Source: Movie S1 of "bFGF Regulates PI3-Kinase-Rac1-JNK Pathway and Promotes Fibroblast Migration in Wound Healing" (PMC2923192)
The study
The authors scratch confluent cultures of primary skin fibroblasts from 3-day-old rats with a pipette tip (a linear wound of about 500 µm), film the cells, and test how the growth factor bFGF and several signalling proteins affect their migration. Mitomycin-C (5 µg/ml) is used to block cell proliferation, so that movement can be assessed separately from cell division.

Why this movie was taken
It is the untreated control, with no bFGF; a companion movie shows cells given 100 ng/ml bFGF. The cells are in medium with 0.5% serum. Single panel, grey-scale transmitted-light view, no fluorescent marker described, no genetic change. Recorded for 24 h. The paper states 1 h intervals, but the file has 114 frames, so the true frame interval is uncertain. No clock or scale bar is visible in the frames supplied.

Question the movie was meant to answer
Without added bFGF and with proliferation blocked, what do the fibroblasts around a scratch do over 24 h: do they move, in what manner, and how does the wounded area change, if at all?

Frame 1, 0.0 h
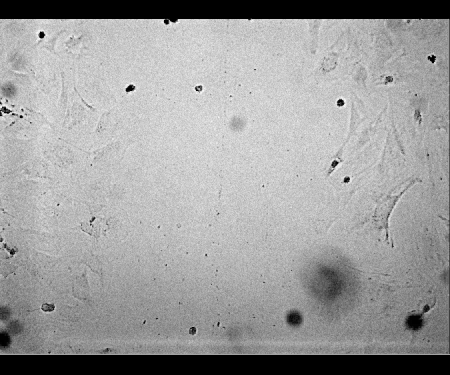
Dermal fibroblasts from newborn rats face each other across a scratch that has stripped away their neighbours. Unlike epithelial cells, fibroblasts hold only loosely to one another and generally crawl as individuals: Rac-driven actin polymerisation pushes out a lamellipodium, new integrin adhesions grip the substrate, and Rho-dependent actomyosin contraction pulls up the rear. A scratch offers free space and relieves contact inhibition, but sustained crawling usually also needs growth-factor signals. Here those are scarce, with 0.5% serum and no bFGF, and mitomycin-C crosslinks DNA to block division. Any filling of the gap should therefore come mainly from movement or spreading, which sets the baseline for bFGF.

At the start the wound is open, with no spread cells in its middle. Both margins are ragged and made of separate cells, so thinly spread that they barely show in unstained transmitted light. Several on the right are spindle-shaped or polygonal; one has a long, concave edge and a forked end, a shape that suggests contractile tension between adhesion sites. Few cells show an obvious broad lamella facing the gap, though one frame cannot reveal direction of travel. The small, compact dark bodies are probably rounded, damaged cells or scratch debris, and may not be migrating at all.

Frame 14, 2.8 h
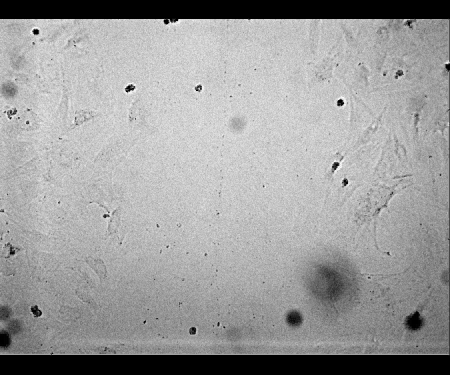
Even without added bFGF, some marginal fibroblasts are already crawling, each on its own and at its own pace. The most productive is the uppermost gap-facing cell on the left: it spreads a broad, faint front and shifts gapward by about one and a half cell widths, roughly a seventh of the gap. Below it, near mid-height, another narrows as it advances, trailing a thin process.

The concave-edged cell on the right now reveals its polarity: its granular body spreads toward the gap while the concave side trails. Its lower end is drawn out into a long, thin tail whose tip stays almost in place, and its upper end becomes fine strands. Probably Rac-driven protrusion and contraction carry the body forward faster than the rear adhesions let go. Just ahead of it, a very thin fibroblast can barely be made out by a faint oval, probably its nucleus.

Neighbours mostly change shape, so the edge advances unevenly and the wound centre stays empty. Residual serum factors or signals the cells make themselves could sustain this, though the movie cannot say which. The compact bodies isolated in the gap stay put, as expected of debris or dead cells; a few near cells shift, perhaps carried along.

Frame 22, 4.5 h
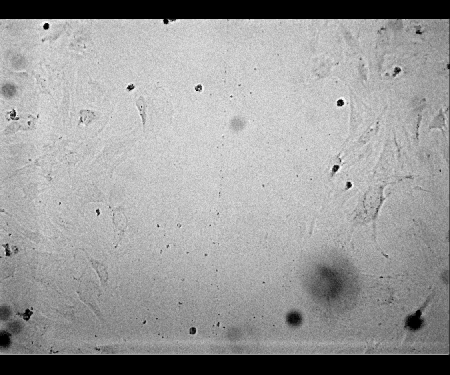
The margin fibroblasts keep remodelling their shape, but little of this becomes advance, so the wound centre stays cell-free. On the right, the concave-edged cell seems to be in a contractile phase: its rear edge draws toward the gap while its front barely moves, narrowing the body. The lower tail still holds near its tip, so actomyosin is probably pulling against rear adhesions that have not let go.

On the left, the uppermost gap-facing fibroblast condenses from a broad, faint cell into a spindle, mostly after 3.8 h. It points along the wound margin rather than across it, as if polarity is not firmly set by the free space. The cell behind it pulls in its extensions and becomes compact. The mid-height cell does the reverse, rounding out to an oval, shifting slightly gapward and largely losing its trailing process, probably by retraction. The dark body beside it drifts the other way, so it was not firmly attached.

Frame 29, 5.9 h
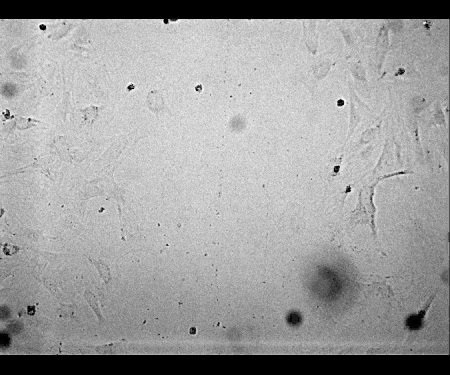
The fibroblasts cycle between contracting and re-spreading, and only some of these cycles yield a step toward the gap. On the left margin, the uppermost cell shows a productive one: its spindle bends, widens at the upper end from about 5.1 h, and becomes a broad oval roughly a cell width farther gapward, leaving only a faint tail. Its earlier condensation was therefore a passing phase, probably followed by renewed Rac-driven spreading.

The mid-height cell thins rather than collapses. From about 5.1 h its thick part narrows to a strand, but a faint, flat body with a fine process spreads on the gapward side. The strand is therefore probably its contracted rear edge and the flat part its lamella.

On the right, the concave-edged cell narrows further. Its lower tail shortens, leaving a faint remnant near the old tip, so rear adhesions are probably yielding to actomyosin tension. Its upper arm lengthens and thickens because the body moves gapward while the arm's tip stays in place: a second tail under tension. Ahead of it, the very thin fibroblast creeps farther beyond the margin. The wound centre remains empty.

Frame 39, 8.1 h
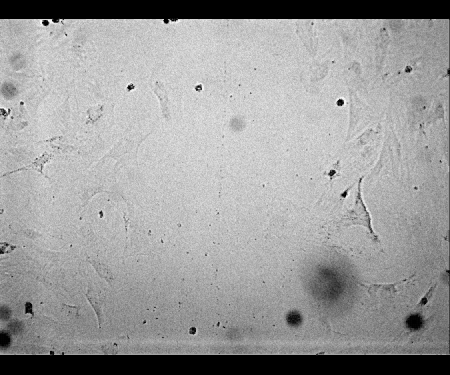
The concave-edged fibroblast on the right margin completes a rear release. Its upper arm shortens steadily from 5.9 h, is a thin remnant by 7.0 h and is gone by about 7.4 h, leaving a triangular cell with a nearly straight trailing edge and a faint fan spread toward the gap. Probably actomyosin tension overcame the adhesions at the arm's tip, and the freed end recoiled into the body. The lower tip holds, so the cell pivots more than it advances. Ahead of it, the very thin fibroblast does advance, its nucleus now clearly beyond the margin; flat, barely visible cells can make the steadier progress.

On the left, the mid-height cell's thin front reaches specks lying ahead of it: they had been still since the start, then move back toward its body from about 6.6 h. Rearward actin flow, which in other cells runs away from the leading edge [PMC2535565], could carry them.

The uppermost fibroblast narrows from an oval back to a spindle along the margin, gaining little ground. A cell farther back gathers into a branched body with a long tail pointing away from the wound. Two dark bodies on the right margin drift gapward beside faint processes, probably carried by thin cells.

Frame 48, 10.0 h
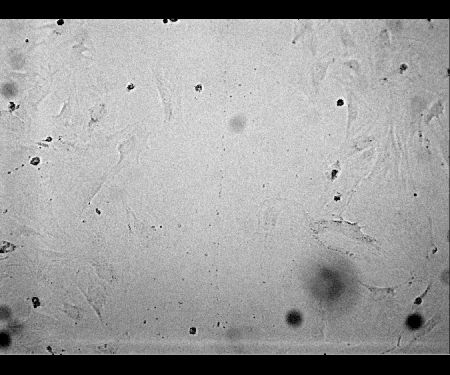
The fibroblasts' contractile cycles now have different outcomes. On the right, the concave-edged cell loses its upper corner, which sinks into the body mostly between 8.7 and 9.8 h. It becomes a broad lens whose long axis points across the gap, while its lower rear tip still holds. Ahead of it, the very thin fibroblast keeps advancing at a steady pace, its faint nucleus now roughly a fifth of the way across the gap. Its polarity is sustained, without the contractile pauses seen in its neighbours.

On the left, a broad, faint cell draws into a long oblique spindle, with a wider end toward the gap and a trailing tail, suggesting firmer front–rear polarity. The branched cell farther back rounds up by 8.9–9.3 h, its tail reduced to a line of beads. It stays round, and no division appears, so detachment or death is more likely than mitosis, though the movie cannot distinguish them. The uppermost cell barely advances.

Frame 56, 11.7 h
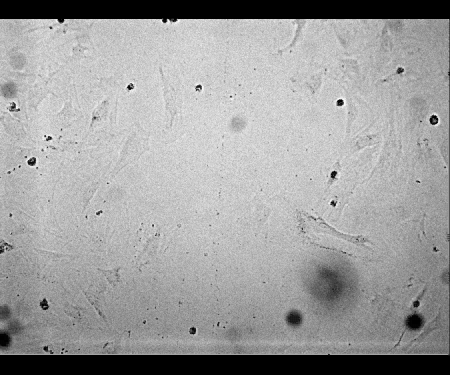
Individual fibroblasts are still stepping into the gap, but out of phase with one another. On the right, the lens-shaped cell narrows as its upper edge draws inward, while its gapward end creeps forward and its rear shortens. Protrusion and rear contraction now act along one axis, so this is advance rather than the earlier pivoting. The thin fibroblast ahead of it continues farther in, and a tapered process extends gapward from the top of the margin.

On the left, the oblique spindle spreads into a broad, faint front while keeping its tail. Below it, the mid-height cell finishes a step: the strand at its rear fades between 11.0 and 11.5 h, and its flat gapward body thickens into a granular patch. Probably the rear let go and the cell drew in around its front.

Another cell farther down condenses into a triangle. Far behind the right margin, a polygonal fibroblast rounds up abruptly between 11.0 and 11.5 h; detachment, death or mitotic entry are all possible. The cell that rounded earlier on the left remains single and round, which further weakens mitosis there. Most of the wound remains open.

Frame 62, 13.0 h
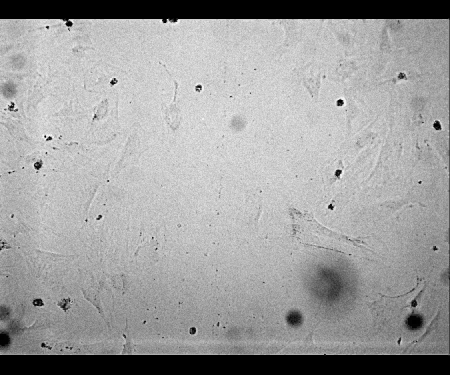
Fibroblasts here can be clearly polarised yet move in the wrong direction for closing the wound. On the left, the uppermost gap-facing cell gathers its spindle into an oval body at the lower end from about 12.3 h, drawing the rest into a thin tail. Probably the body is moving forward while the rear adhesions hold, but along the margin rather than across it. The lens-shaped cell on the right does creep gapward at its front, while its rear tip barely follows, so it lengthens.

Behind the uppermost cell, a compact dark body that had not moved since the start is pulled away from the gap from about 12.3 h. Nothing dark holds it, so a flat, barely visible fibroblast is probably retracting with the body stuck to it.

The tapered process at the top of the right margin thins and has almost vanished by 13.0 h. The thin cell inside the gap narrows to a faint line, though it still moves gapward.

Behind the lower left margin, a flat fibroblast collapses between 12.7 and 13.0 h into a dark, ragged body. That irregular surface suggests blebbing, perhaps early death, rather than smooth mitotic rounding. The two cells that rounded earlier remain single and drift slightly. Most of the wound stays open.

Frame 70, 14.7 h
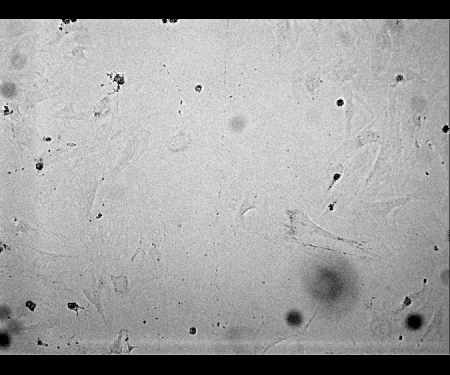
The uppermost gap-facing fibroblast on the left keeps crawling along the margin, with only a small gain into the gap, while its rear adhesion still holds. Its tail is stretched so thin that by 14.4–14.7 h it shows mainly as a line of beads. The far tip has not moved, so the tail is probably intact and beading under tension rather than released. The body spreads into a broad, faint oval.

Inside the gap, the thin fibroblast re-spreads from about 13.8 h and shifts farther in with a concave edge, so its narrowing was temporary. The lens-shaped cell barely advances.

Behind the upper left margin, the flat fibroblast that had pulled the compact dark body back collapses around it from about 13.4 h. It leaves branched retraction fibres by 13.8–14.2 h and becomes a ragged dark cluster. Some of that darkness belongs to the older body, so it does not by itself show death. Death is still possible; low serum, mitomycin-C or scratch damage could contribute, but the movie cannot separate them. The wound remains largely open.

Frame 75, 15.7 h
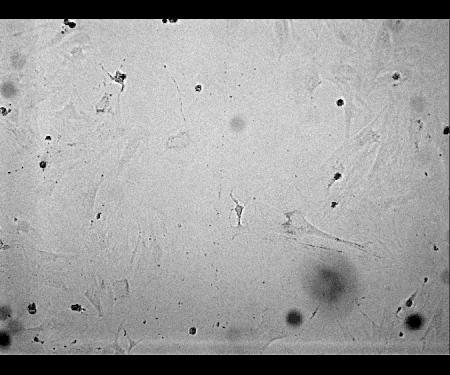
The fibroblast that has travelled farthest into the gap, more than a third of the way across from the right margin, now contracts instead of spreading. Its thin sheet with a concave edge gathers from 14.9 h into a small, dense body with branched processes above and below, shifting only slightly gapward. Probably actomyosin tension is pulling the cell in around a few remaining adhesions; it stays attached, and its earlier narrowing was reversible, so this need not be death. Behind it, the lens-shaped cell also tightens: its front narrows and its upper edge draws in, but its long rear stays anchored, so it gains little ground.

On the left, the collapsed fibroblast behind the upper margin loses its ragged outline and holds straight, tapered arms from about 14.9 h. It may be re-extending along its retraction fibres, so it is not clearly dead at this stage. The uppermost gap-facing cell hardly moves, and its tail persists as a nearly continuous beaded thread to a tip that stays in place: the rear is still tethered. Most of the wound remains open.

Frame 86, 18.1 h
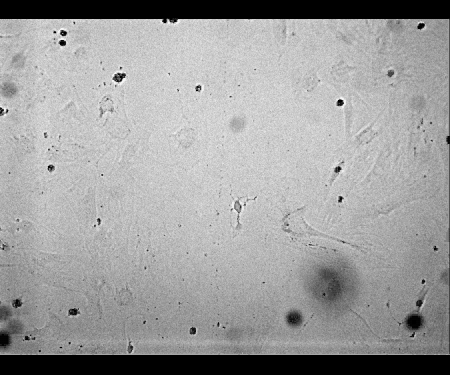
Without added bFGF, the fibroblasts keep reshaping, but little of it becomes advance. The contracted cell inside the gap stays attached and alters its polarity: its upper process withdraws, and from about 17.0 h a branched one grows back toward the right margin while the body barely moves. Probably local actin-driven protrusion is probing in a new direction without traction strong enough to pull the cell along. Behind it, the lens-shaped cell's front becomes concave between two held corners, suggesting tension between adhesions rather than progress.

On the left, the uppermost gap-facing cell stays tethered by its tail, which fades but is still a fine thread at 18.1 h. The thread's far tip, fixed until about 15.7 h, now creeps toward the cell, so the rear adhesion is probably beginning to slip. The body rounds and flattens, shifting only slightly gapward. The collapsed fibroblast behind it loses its arms by 16.6–17.0 h and becomes a dark cluster again, so any re-extension failed and death is more likely. At the lower edge of the field, another spread cell condenses into a small body. Most of the wound remains open.

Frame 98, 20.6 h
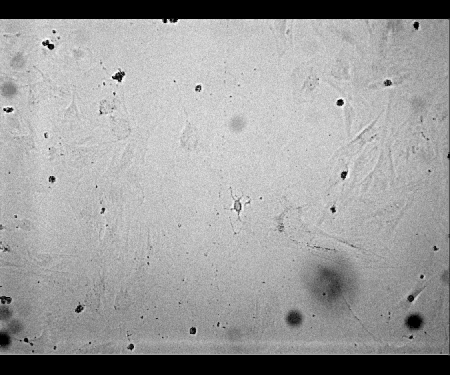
Shape change and forward movement remain largely uncoupled in these bFGF-free fibroblasts. The contracted cell inside the gap swaps its processes: the branch toward the right margin thins to a beaded thread, a forked one extends upward, and the lower one thickens, then thins by 19.8 h. The body does not move, so it is alive and still protruding, but probably no process grips long enough to become a front.

The lens-shaped cell behind it relaxes, thinning as its concave front creeps slightly gapward and its rear stays anchored. Probably protrusion is regaining ground over contraction. On the left, the uppermost gap-facing cell elongates from about 18.9 h into a teardrop whose upper point runs into the old tail, so that end is its rear. The tail's far tip continues to creep toward it. A very faint, wide lamella surrounds the thicker centre, yet the body gains almost nothing.

At the lower edge of the field, the condensed cell loses its tail and rounds up. A lobed dark body behind the lower left margin drifts farther from the wound. It has been lobed and drifting since the first hours, which fits clumped dead cells or debris rather than a division. Most of the wound remains open.

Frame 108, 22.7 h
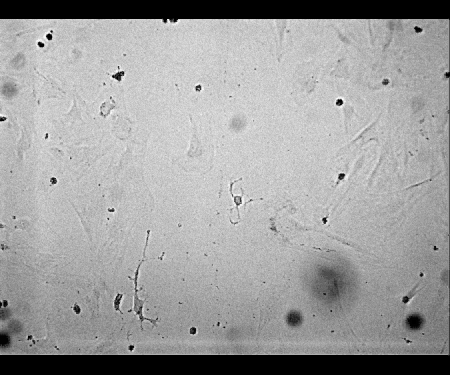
Two fibroblasts on the lower left margin contract sharply, one after the other, and the second gives up ground it had gained. The first gathers into a ragged, granular cluster by 21.0 h and is probably the small dark body beside its neighbour from 21.5 h. The neighbour is probably the mid-height fibroblast that had crept into the gap. A faint granular sheet at 21.2 h, it draws back toward the margin and becomes a dense body with long, beaded, branching arms within about half an hour, then remodels them through 22.7 h. Probably actomyosin pulls the cell body in while scattered adhesions hold the arms, as in the contracted cell inside the gap, which still swaps processes without travelling. Stress from low serum or mitomycin-C is possible, but unproven.

The uppermost gap-facing fibroblast does the opposite. The tip of its old tail stops following at about 21.0 h, so the tail has probably broken away from the body. The cell's thick centre narrows, while its thin lamella, already outlined on the gapward side, becomes clear around the lower end by 22.7 h. Its body moves mainly along the margin. The lens-shaped cell creeps slightly gapward, but most of the wound remains open.

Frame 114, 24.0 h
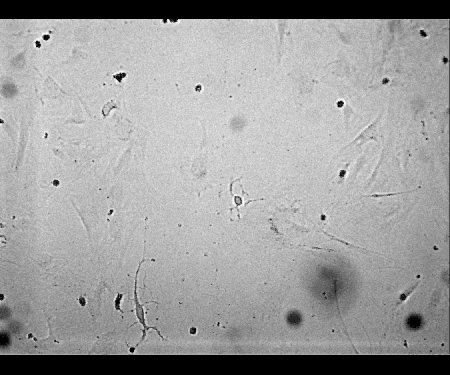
Over 24 h without bFGF, these fibroblasts remain motile as individuals: a few reach far into the wound, but most stay near the margins and much of the gap is still bare. The uppermost gap-facing cell on the left has now covered about two-fifths of the gap's width. Here its body moves into the area where its lamella spread, drawing the rear into a fine tail, but this step runs mainly along the margin. A slender spindle behind the right margin glides about a body length gapward, so persistent crawling is possible here, though that cell has not reached the gap.

On the lower left, the contracted fibroblast empties its upper arm, leaving a beaded thread by 23.4 h. Its body smooths into a spindle and fine side processes sprout, so it is remodelling, not simply collapsing. The contracted cell inside the gap loses its lower loop to short, beaded stubs without moving, and the lens-shaped cell's front stalls. Probably protrusion and contraction both work, but without bFGF they are rarely coordinated for long enough, or in enough cells, to close the wound.

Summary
Fibroblasts move by coupling lamellipodial protrusion, adhesion, actomyosin contraction and rear release. Here these steps run out of phase in separate cells. The uppermost gap-facing fibroblast on the left advances quickly at first (0–8 h), then turns along the margin. From 13.0 h it draws out a tail whose far tip holds until about 15.7 h, slips slowly, and is probably left behind at about 21 h. On the right, a very thin fibroblast creeps steadily into the gap from the first hour, contracts at about 15 h more than a third of the way across, and then swaps processes without travelling. Behind it, the concave-edged fibroblast sheds its upper arm by about 7.4 h, becomes a lens pointing across the gap by 10.0 h, and creeps forward with its rear held. A mid-height cell on the left enters the gap, then probably contracts back toward the margin at 21–22 h. Other cells round up or collapse, some probably dying. The advancing cells do not form a closing front.

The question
The movie answers it partly. Without bFGF, the fibroblasts still move, individually and unevenly, with much shape change per step. The wound is sparsely invaded but not closed. The separation between the leading cell bodies, measured straight across the gap, falls to about a sixth of its starting value, although these cells lie at different levels. Visible cell texture rises only from about a tenth to three tenths of the central gap, and very thin cells are missed by such a measure. No division is evident, so the entry reflects movement and spreading. In the companion bFGF movie, many cells cross and texture covers about two thirds by the same frame number, consistent with a stronger response. Mitomycin-C alone stopped human dermal fibroblast migration in one study at a higher dose [PMC7529912], so it may slow these cells too, but it does not prevent migration in the bFGF movie. That movie has 144 frames against 114 here; if the interval was the same and that movie spans 24 h, this one covers only about 19 h. The scale is uncertain, and each condition is one field.

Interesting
1. The contracted cell inside the gap (15.7–24.0 h) and another on the lower left (21.7–24.0 h) become branched, with beaded arms, both after entering the gap. Contraction around held adhesions, or lamellar collapse onto microtubule-supported arms, could explain this. The shape is clear; the cause is a guess. Live actin, paxillin and tubulin imaging, with ROCK inhibition or late bFGF addition, could separate these.

2. Several cells behind the margins round up or become dark clusters (8.9–20.6 h). Death is likely for some and could reduce the pool of migrants. One cluster also contains an older compact body that the cell had pulled back, so darkness alone is weak evidence. Caspase and membrane-integrity dyes, with and without mitomycin-C and at higher serum, would test this.

3. The left leader's net path is about twice as long across the gap as along the margin, but it makes nearly two thirds of its gapward gain by 8 h and then runs mainly along the margin. Loss of a directional cue as it leaves its neighbours, a held tail, or matrix tracks left by the scratch might turn it. I am confident of the bend, but it is one cell. Tracking many cells, with fibronectin staining and scratched versus barrier-made gaps, would test guidance.

